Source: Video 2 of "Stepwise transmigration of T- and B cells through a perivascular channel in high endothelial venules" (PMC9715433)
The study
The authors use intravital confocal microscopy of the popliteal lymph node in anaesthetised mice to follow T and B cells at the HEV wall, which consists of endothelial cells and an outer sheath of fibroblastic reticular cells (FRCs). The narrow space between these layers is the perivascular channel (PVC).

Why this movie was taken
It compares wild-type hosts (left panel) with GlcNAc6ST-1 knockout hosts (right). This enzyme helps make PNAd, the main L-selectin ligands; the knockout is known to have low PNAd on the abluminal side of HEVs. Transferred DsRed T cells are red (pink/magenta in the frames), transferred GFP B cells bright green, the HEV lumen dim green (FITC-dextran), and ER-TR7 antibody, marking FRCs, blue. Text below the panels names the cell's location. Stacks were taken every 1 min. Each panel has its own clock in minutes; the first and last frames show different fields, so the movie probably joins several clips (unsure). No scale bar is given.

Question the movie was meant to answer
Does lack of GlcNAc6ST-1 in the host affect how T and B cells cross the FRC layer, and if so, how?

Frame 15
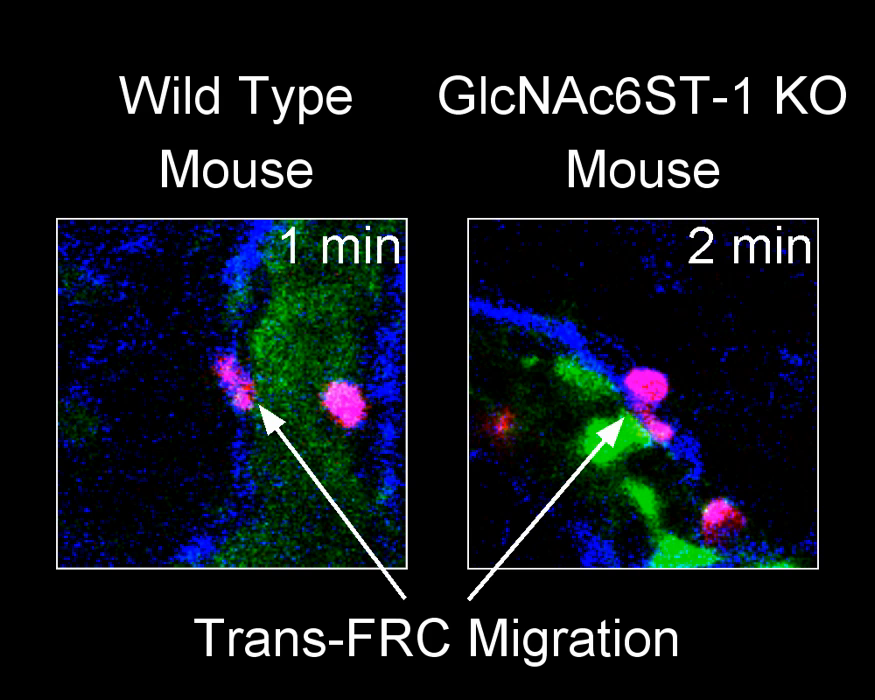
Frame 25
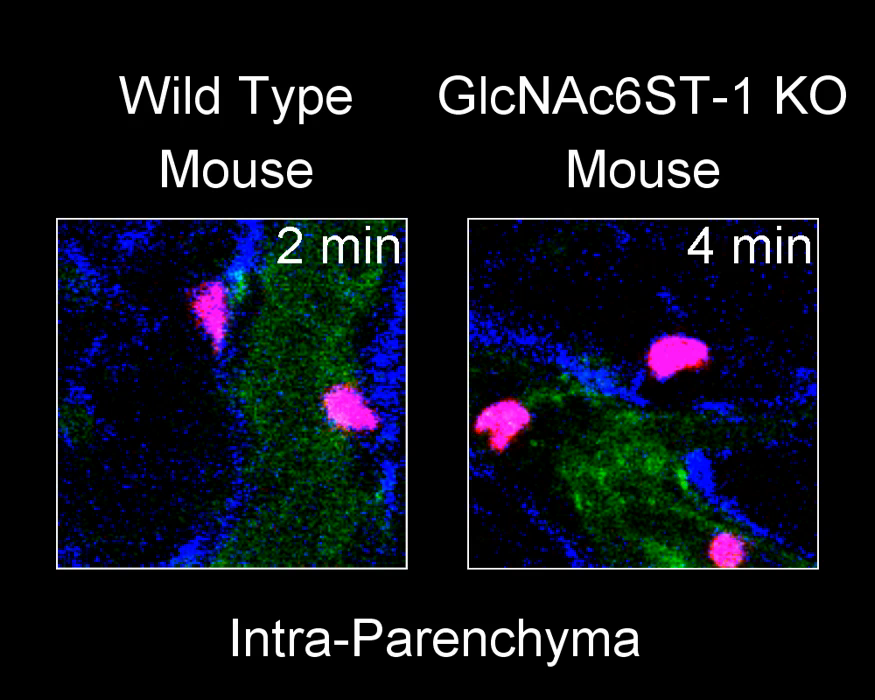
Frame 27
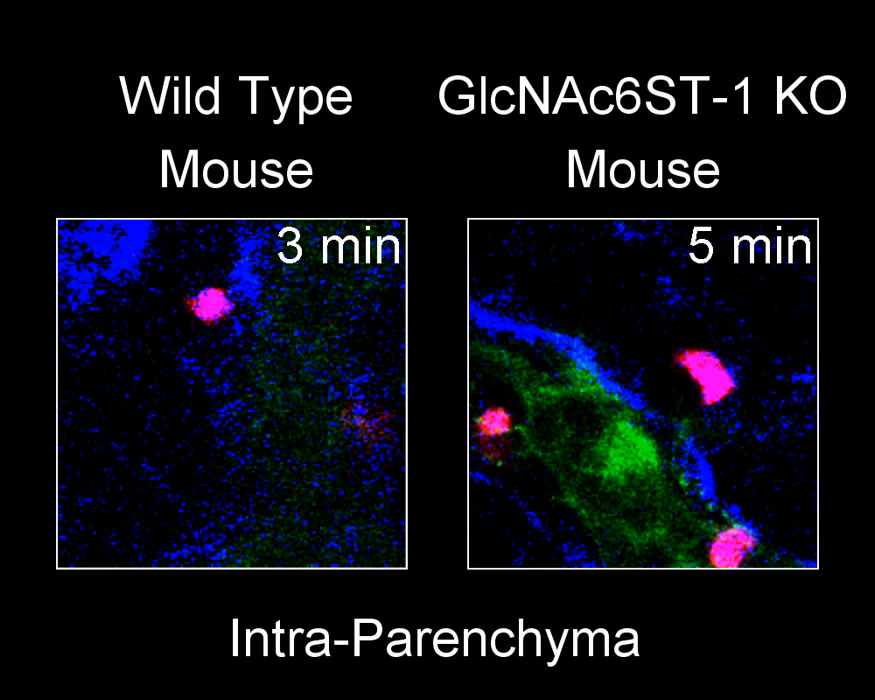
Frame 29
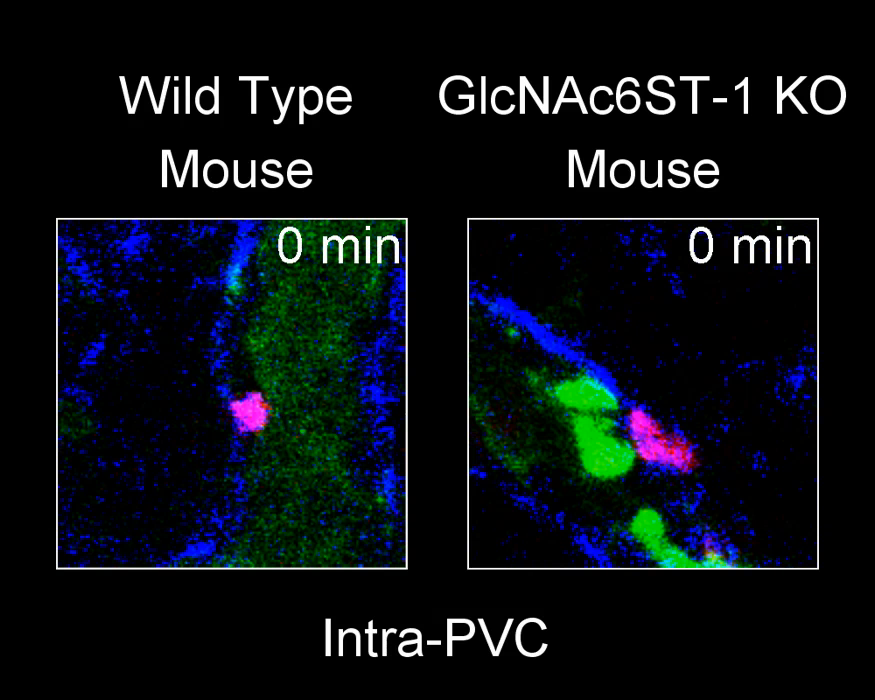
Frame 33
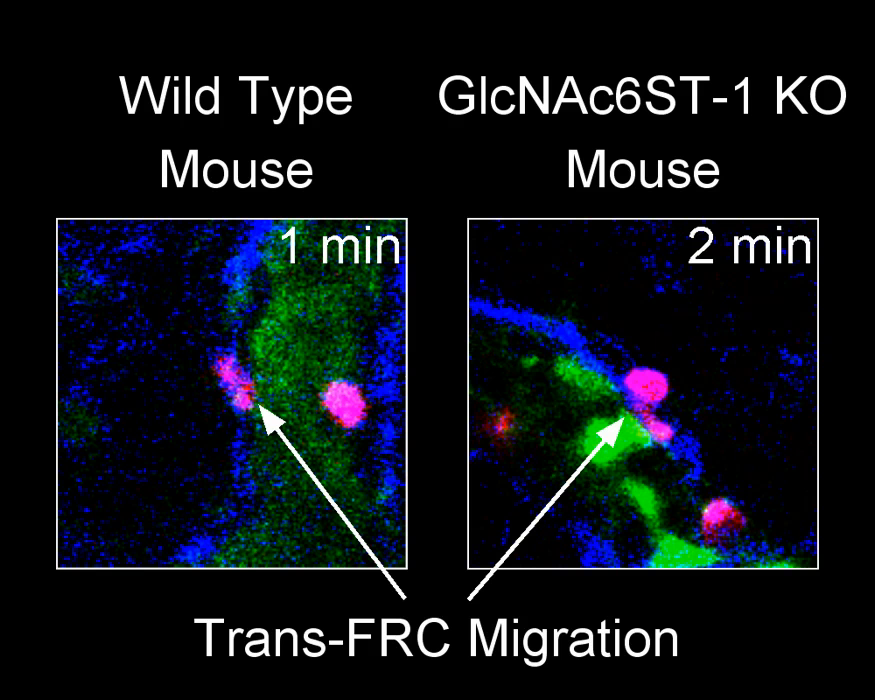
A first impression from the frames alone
In the knockout host, the slow phase is bringing the body and rear through, not opening the path. Seen: the knockout T cell has a lobe outside at 1 min and most of its body outside at 2 min. It keeps a waist and inner remnant, and still rests on the sheath at 3 min. The knockout B cell is an hourglass at 2 and 4 min, is still tethered by a narrow rear at 6 min, and has a tail at the sheath at 8 min. Both get a front out early. Inference: if L-selectin engagement in the channel matters, it may act on completing passage (nuclear transit, rear de-adhesion or contraction) rather than on finding or starting an exit. Simple loss of adhesion would not obviously predict a retained rear. A tighter gap or cell-to-cell variation remains possible with one cell of each type per host.

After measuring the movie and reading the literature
Knockout-host lymphocytes linger half-way through the sheath
In mice lacking a sugar-modifying enzyme, the one T cell and one B cell filmed push a front out of the vessel sheath early and then take minutes to bring the rest of the body through, but only the B cell clearly shows a long late phase, so this does not show which phase the enzyme affects.

What could not be tested comes first: whether the enzyme affects a particular phase of crossing needs many cells, sampling faster than one minute, and a labelled nucleus and rear. None of these exists here, and the only partial check, two more knockout cells in Fig S4, did not support a consistent late phase (0 of 2).

Lymphocytes leaving a high endothelial venule squeeze from the perivascular channel through a sheath of fibroblastic reticular cells. The first reader noticed that in the GlcNAc6ST-1 knockout host the filmed T and B cells get a front out early and are slow to bring the body through.

The shapes are real. The knockout T cell at 2 min has an outer lobe, a 14-pixel waist and an inner remnant; at 3 min it is outside, touching the sheath by a taper. The knockout B cell has a lobe outside at 1 min, is about half outside at 2-3 min, and still has a tail at the sheath at 8 min. From half-out to out takes about 5.7 min, against about 1.6 min in the wild-type B cell; in the T cells it is about 1.7 against 0.6 min, a difference near one sampling interval (interpolated). Areas come from single planes re-chosen each minute, the lobe changes depth between 3 and 4 min, and a bright body beside the site at 7-8 min is probably a following cell.

So the late phase is clear in 1 of 4 knockout cells, weak in 1, unreadable in 1 and opposite in 1. What holds for all four, chosen by the authors, is a long span of the sheath. That is the paper's own result: 2.5 vs 1.6 min for T cells and 3.6 vs 1.9 min for B cells. Its clock starts with the first spanning frame, so the lengthening must come after the front appears.

Other data are mixed. Channel dwell is not significantly longer in the knockout, but its means rise, B cells are slower in channel and parenchyma, and blocking PNAd with MECA79 lengthens dwell and path. An effect confined to completion is therefore unlikely but not excluded. The cause is untested.

A held-back body or rear is known elsewhere: myosin-IIA-deficient T cells cannot bring the nucleus through endothelium, and CD31-deficient neutrophils fail to detach the uropod at the outer wall. Only the phase split at this sheath would be new, and it is not established.

Deciding test: front-out, half-out and rear-out times in many cells at about 10-s sampling with labelled nuclei, in both hosts.

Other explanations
1. Completion-specific defect (nuclear transit, rear contraction or de-adhesion): about 12%. For: 1 of 4 KO cells clearly, 1 weakly; roughly 2 µm waist in the KO T cell; PVC dwell not significantly longer in KO (p=0.156 T, 0.104 B). Against: 1 of 4 (Fig S4 T) opposite; mean dwell does rise (T 27 vs 21, B 42 vs 30 min), so absence of an earlier delay is not shown; B-cell velocity is lower in the channel (p=0.016) and in the parenchyma (p=0.006), which suggests slower movement in general for B cells; MECA79 lengthens dwell and path and lowers meandering index, so exit finding can be affected. Cause untested: no nuclear, myosin or adhesion label.

2. Tighter gap, local sheath structure or crowding at the filmed site: about 8%. For: narrow waist; a probable following B cell at the same site. Against: slower crossing holds as a group over 26 T and 23 B cells in 4 mice. Gap size was not measurable.

3. Display or choice as the main source: about 10%. For: KO B example lasts 7 min against a group mean of 3.6; re-chosen planes; lobe flips in depth; neighbouring cell. Against: XZ sections also show material on both sides.

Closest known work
Nearest opened: PMC9715433 (source). Same cells, same longer crossing. Left as new: only the within-crossing phase split, clear in 1 of 4 KO cells, so not established.

PMC3777879 (opened, passages): myosin-IIA-deficient activated T cells protrude and pass much cytoplasm but fail to bring the nucleus through endothelium. Same shape of defect; differs in barrier and in being T-cell intrinsic.

PMC10431918 (opened, passages): CD31-deficient neutrophils fail to detach the uropod at the outer vessel wall; cites Hyun et al. 2012 on uropod elongation. Same late, rear-held stage; differs in cell, inflamed tissue and molecule. Hyun 2012 not opened.

Not opened, abstracts only: PMC6051341 and PMC7888707 (L-selectin in monocyte protrusion and neutrophil transendothelial migration), PMC9672103 (neutrophils breaching pericytes), PMC13694715 (GPR84 and uropod de-adhesion).

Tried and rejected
An automatic quadratic fit to the blue sheath failed at 0 and 3 min in the KO B clip, and its outside counts included other green, so those KO B numbers were dropped for hand-drawn lines with watershed. Hand-drawn lines are a judgement and were not blinded to host. The KO B 1-min fraction and KO T 0-min fraction are rejected as segmentation or line errors. Replayed frames were not counted as repeats. V4 and V6 (wild-type hosts) were viewed, but their cells cross in about 1-3 frames by eye, too few to time phases. Fig S4 was judged by eye, not segmented.

